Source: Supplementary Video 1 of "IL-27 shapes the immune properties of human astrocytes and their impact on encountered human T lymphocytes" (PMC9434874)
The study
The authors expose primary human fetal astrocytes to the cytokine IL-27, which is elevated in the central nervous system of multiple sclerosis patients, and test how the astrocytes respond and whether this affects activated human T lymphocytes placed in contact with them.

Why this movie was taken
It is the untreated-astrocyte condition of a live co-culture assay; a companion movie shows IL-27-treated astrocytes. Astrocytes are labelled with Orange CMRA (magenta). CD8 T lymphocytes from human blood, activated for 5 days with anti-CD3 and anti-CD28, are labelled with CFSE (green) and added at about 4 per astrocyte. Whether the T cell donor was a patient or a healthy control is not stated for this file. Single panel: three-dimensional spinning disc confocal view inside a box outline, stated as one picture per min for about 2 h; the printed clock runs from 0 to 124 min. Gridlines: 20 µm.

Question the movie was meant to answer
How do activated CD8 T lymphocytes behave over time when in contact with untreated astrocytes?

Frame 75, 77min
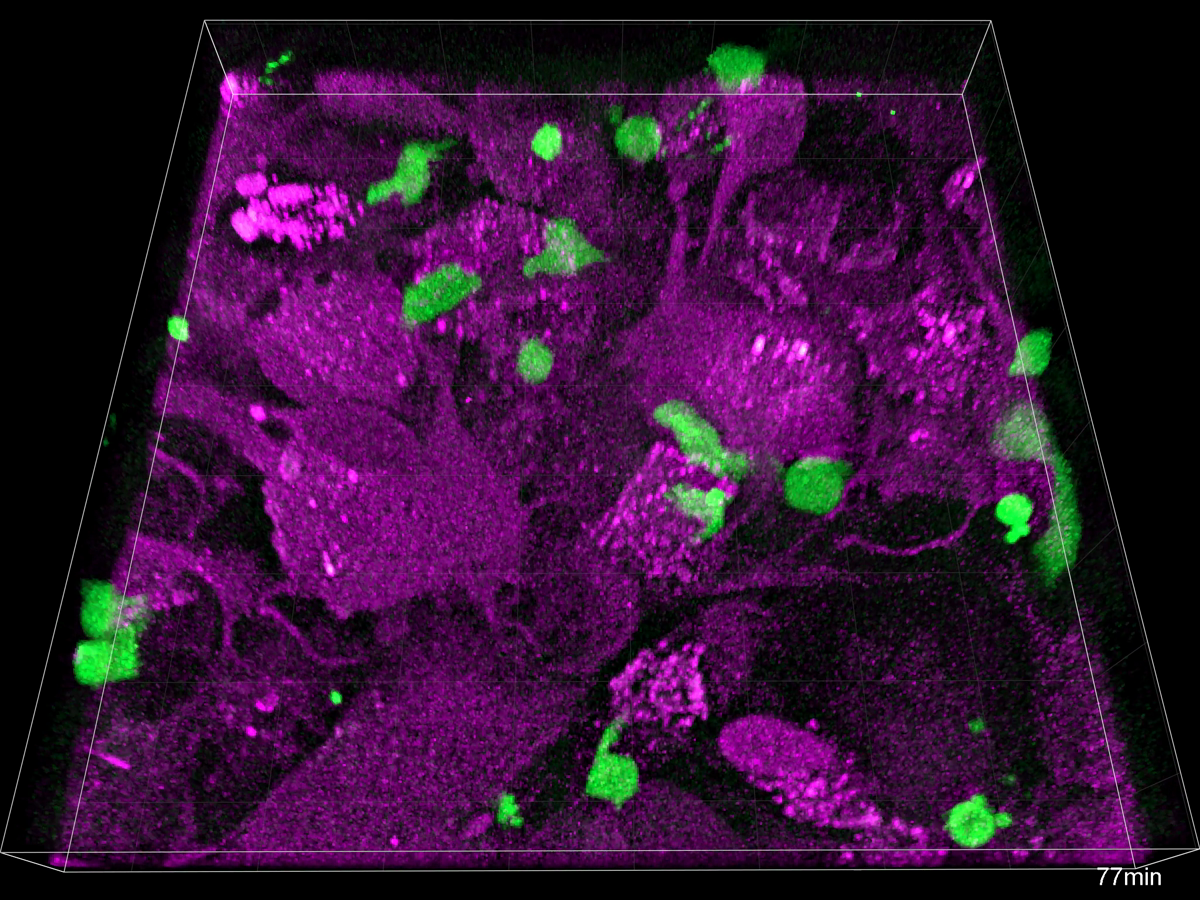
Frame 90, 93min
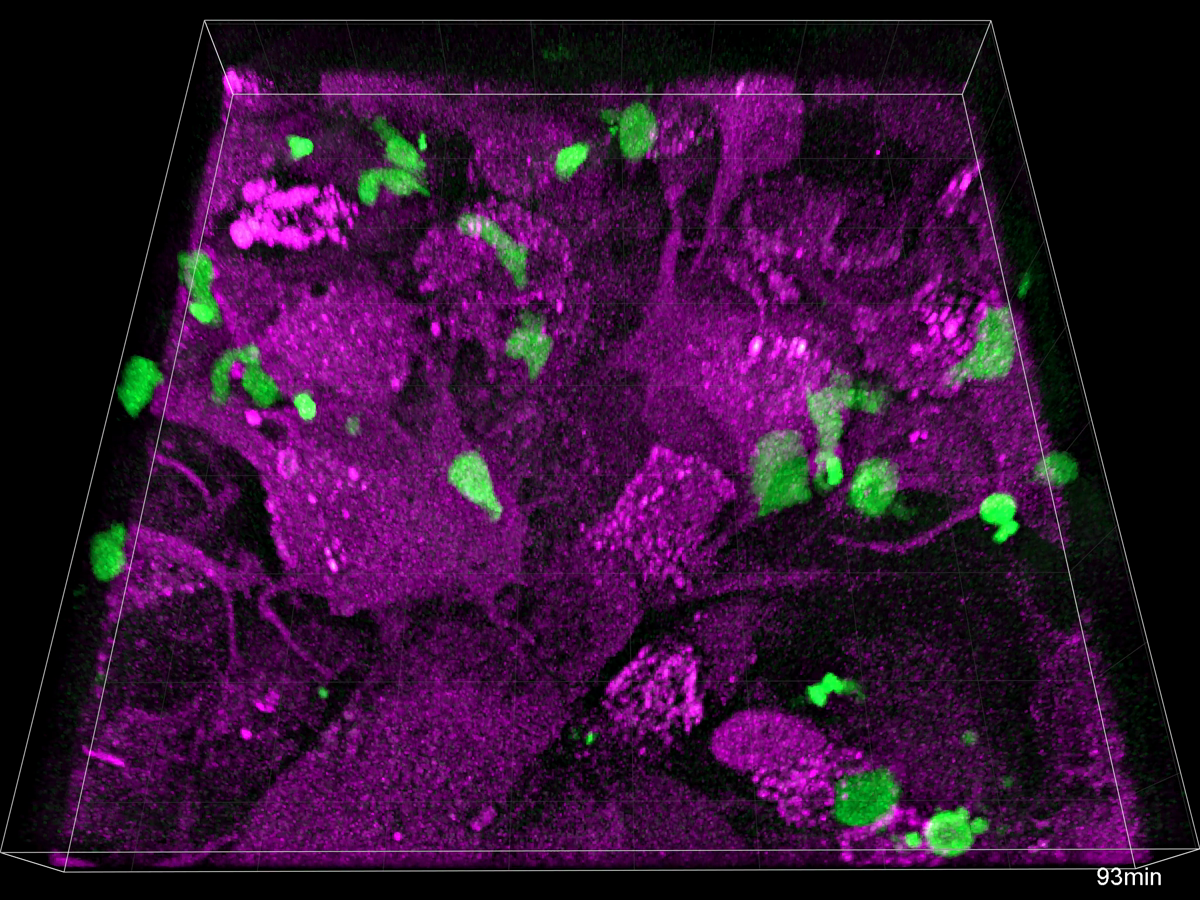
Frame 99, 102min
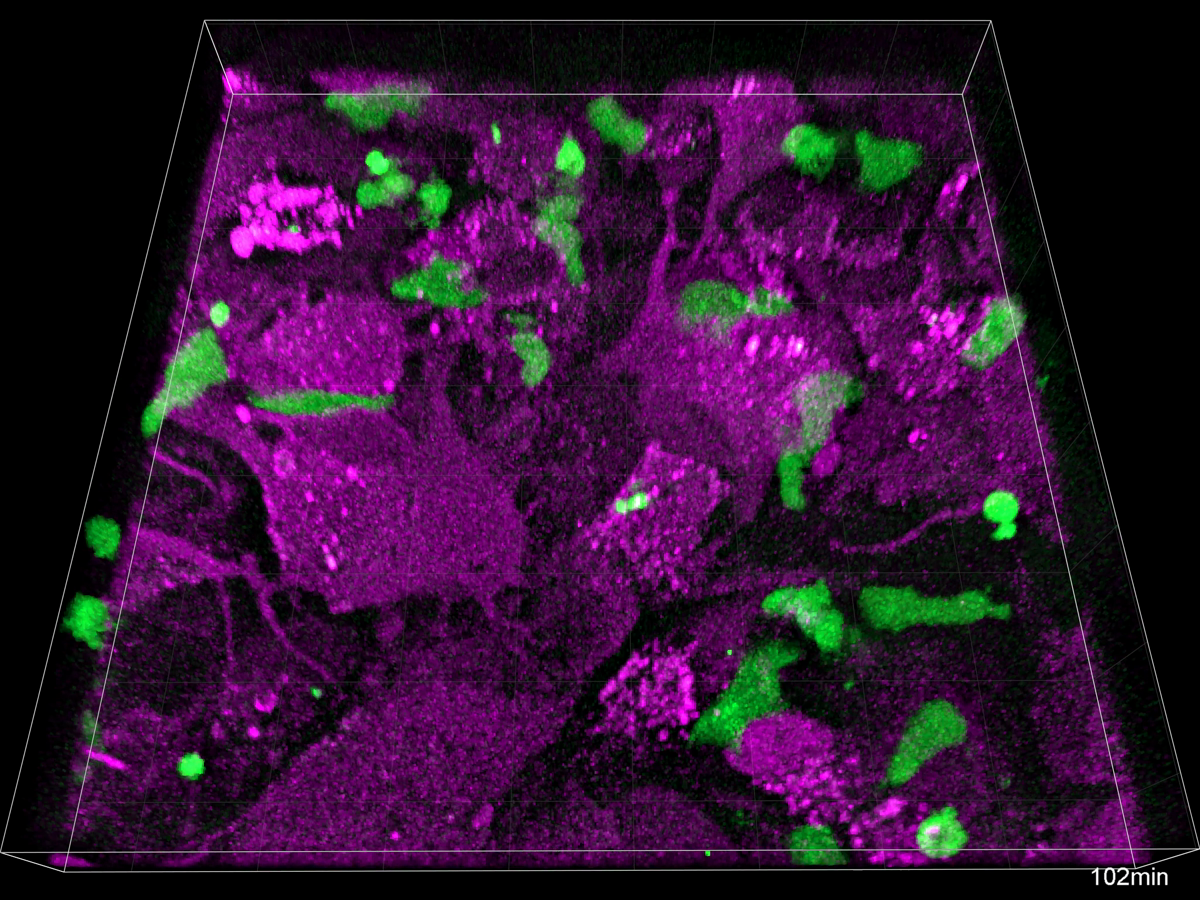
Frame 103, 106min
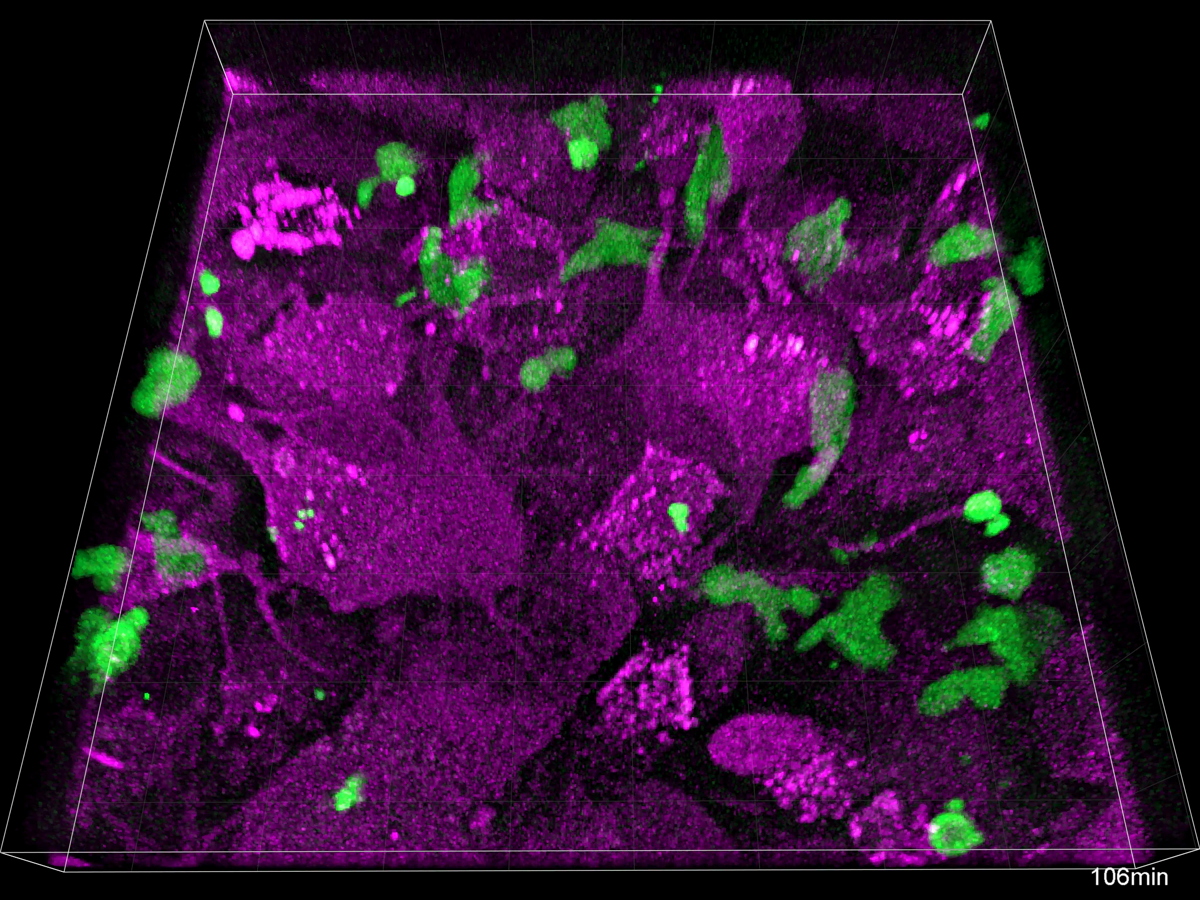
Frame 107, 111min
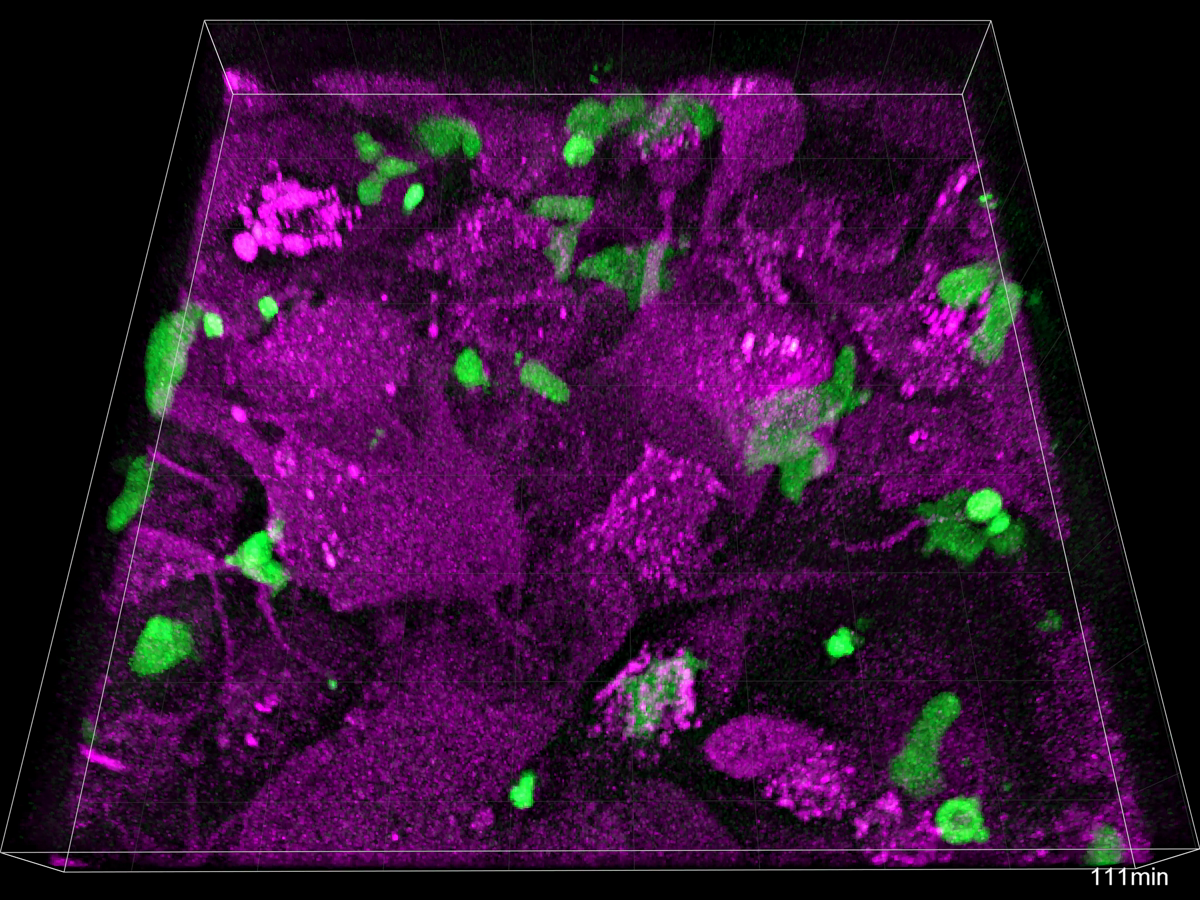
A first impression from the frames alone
Small bright CFSE bodies carry a dim veil, sometimes on the side they are heading toward. Seen: a small bright body crosses from near the granular astrocyte over the oval astrocyte and into the gap (89-95 min), and another crosses the gap at 110-113 min. At 93 and 113 min a faint CFSE smear extends toward the later or current direction of travel; at 110 min it lies to one side. Established: crawling leukocytes have a thin front, which looks dim, and a compact rear. Inference: these may be polarised motile cytoplasts or very small cells, or bright cargo at the rear of a faintly labelled carrier. The veil argues against passive debris and was not used in the notes to separate the options.

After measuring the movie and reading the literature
Tiny bright bodies travel; dim veil shows no direction
Small bright bodies carrying the T cell dye really do travel across the astrocytes about as fast as T cells, with a faint smear beside them in many frames, but the smear does not consistently point the way they are going, so it cannot tell a crawling cell fragment from cargo carried by an unseen cell.

What these bodies are could not be tested here: there is no nuclear, membrane or death dye, and one picture per minute. What can be tested is whether they travel and whether the faint smear beside them points where they go.

They travel. Two small, very bright CFSE bodies cross the gap in frames 86-96 and 104-112. Their footprint is 17-46 um2 against about 129 for whole T cells, and their median steps are 6.5-9 um per frame, within the range of the T cells around them. Mobile small bodies recur in the companion movie (18 of 26 small-body tracks, against 16 of 35 here) and keep direction in both (median turning angles 42 and 58 deg). Drifting debris is unlikely, though single pushes by T cells are possible.

The smear is real: it is present in 10 of 16 measurable frames of the two bodies. It does not mark the front. In only 2 of 9 measured frames does it lie within 45 deg of the next step; one further frame, 109, looks forward by eye but could not be measured. Over 13 tracks here and 22 in the companion, forward minus backward brightness includes zero. Relative to the previous step it trails in this movie but not in the companion, and in both it is slightly stronger along the path than beside it, which stack blur could produce. The first reader's own refuting condition, random direction, is largely met.

Bead structure gives a weak lead. One travelling group in frames 28-33 opens into six peaks, closes to two and opens again, as cargo in an unlabelled carrier would. A second, in the companion movie, opened without being seen to regroup. The named bodies show more than one peak in only 5 of 16 frames, and no carrier is seen in magenta. I favour carried T cell debris at about 0.42 over self-propelled fragments at 0.30, without proof.

The source paper does not discuss these bodies. The group's methods paper treats small objects as debris and excludes them. Motile bodies without a nucleus are described for neutrophils. What remains new is a description only.

A caution: Fig. 5A shows the stills of the two videos under opposite treatment labels. This 'untreated' movie may be the IL-27 one, and its faster T cells fit that.

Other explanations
1. Self-propelled T cell fragments without a nucleus, or very small cells (0.30). For: persistent motion (median turning angle 42 and 58 deg against 90 for random), changing elongated shape, dim material joined to the bright body in some frames. Against: no fixed front-rear order; a group that splits into six peaks and regroups.

2. Passive debris pushed by T cells or moved by flow (0.13). Against: persistent individual paths, while one bright body near pixel (960-1000, 470-515) moves only 0.2-0.4 um/frame (mainly this single body). For: T cells often touch the bodies (e.g. frames 109-111), so single steps could be pushes.

3. Other or mixed identities (0.15).

Separately, about the veil: blur or shear during the 21-slice stack, deconvolution and rendering (methods) may contribute (about 0.4 that it matters). For: an excess along the line of the previous step over the sides (3.9 and 2.9 grey levels), near zero for static bodies; dim material on both sides at frame 93. Against: no clear axial excess for the next step (1.6 and -1.4), correlation of veil with speed only 0.24 and 0.03, and many veils well off the path.

4. First reader's thin dim leading front: not supported (2 of 9 measured veils within 45 deg of the next step; pooled difference includes zero in 2 of 2 movies).

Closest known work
Nearest opened, same assay: PMC8100528 (passages). Same: small debris and dead cells were picked up by the tracker and excluded; tracks stopped at first blebbing, 3-6% dying cells. Differs: passages read do not describe small bodies travelling at T cell speed, a veil, or beads.

Nearest opened, same phenomenon: PMC13419584 (preprint, passages): mouse neutrophil cytoplasts without nuclear signal move persistently. Differs: cell type, tissue, and nuclear state was measured there.

PMC10513376 (opened, keyword passages): same assay; no match on fragments or debris.

Search results only, not opened: PMC4490561 (apoptotic monocytes form beads on a string that break into apoptotic bodies), PMC12341899 (enucleated cells locomote), PMC4553390 (microglia engulf dying neurons).

Left as new: only the description of small CFSE-bright bodies travelling on astrocytes in human CD8 cultures; their nature is open.

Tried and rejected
Forward-pointing veil: not supported. Rearward veil: present in the main movie against the previous step, not repeated in the companion; second bright pieces beyond the 6 um merge radius may explain it (inference). Labelled carrier: not detected, though a dim one would be missed. Repeated frames: none. Rise of small detections with time in both movies: not interpreted, since thresholds and brightness normalisation could contribute. Mobile-body median speeds (6.2 and 5.1 um/frame) come from tracks selected as moving over 3 um/frame, so they are not a fair group comparison with T cells. Treatment effect: not argued. One zoom montage came out blank and was redone.

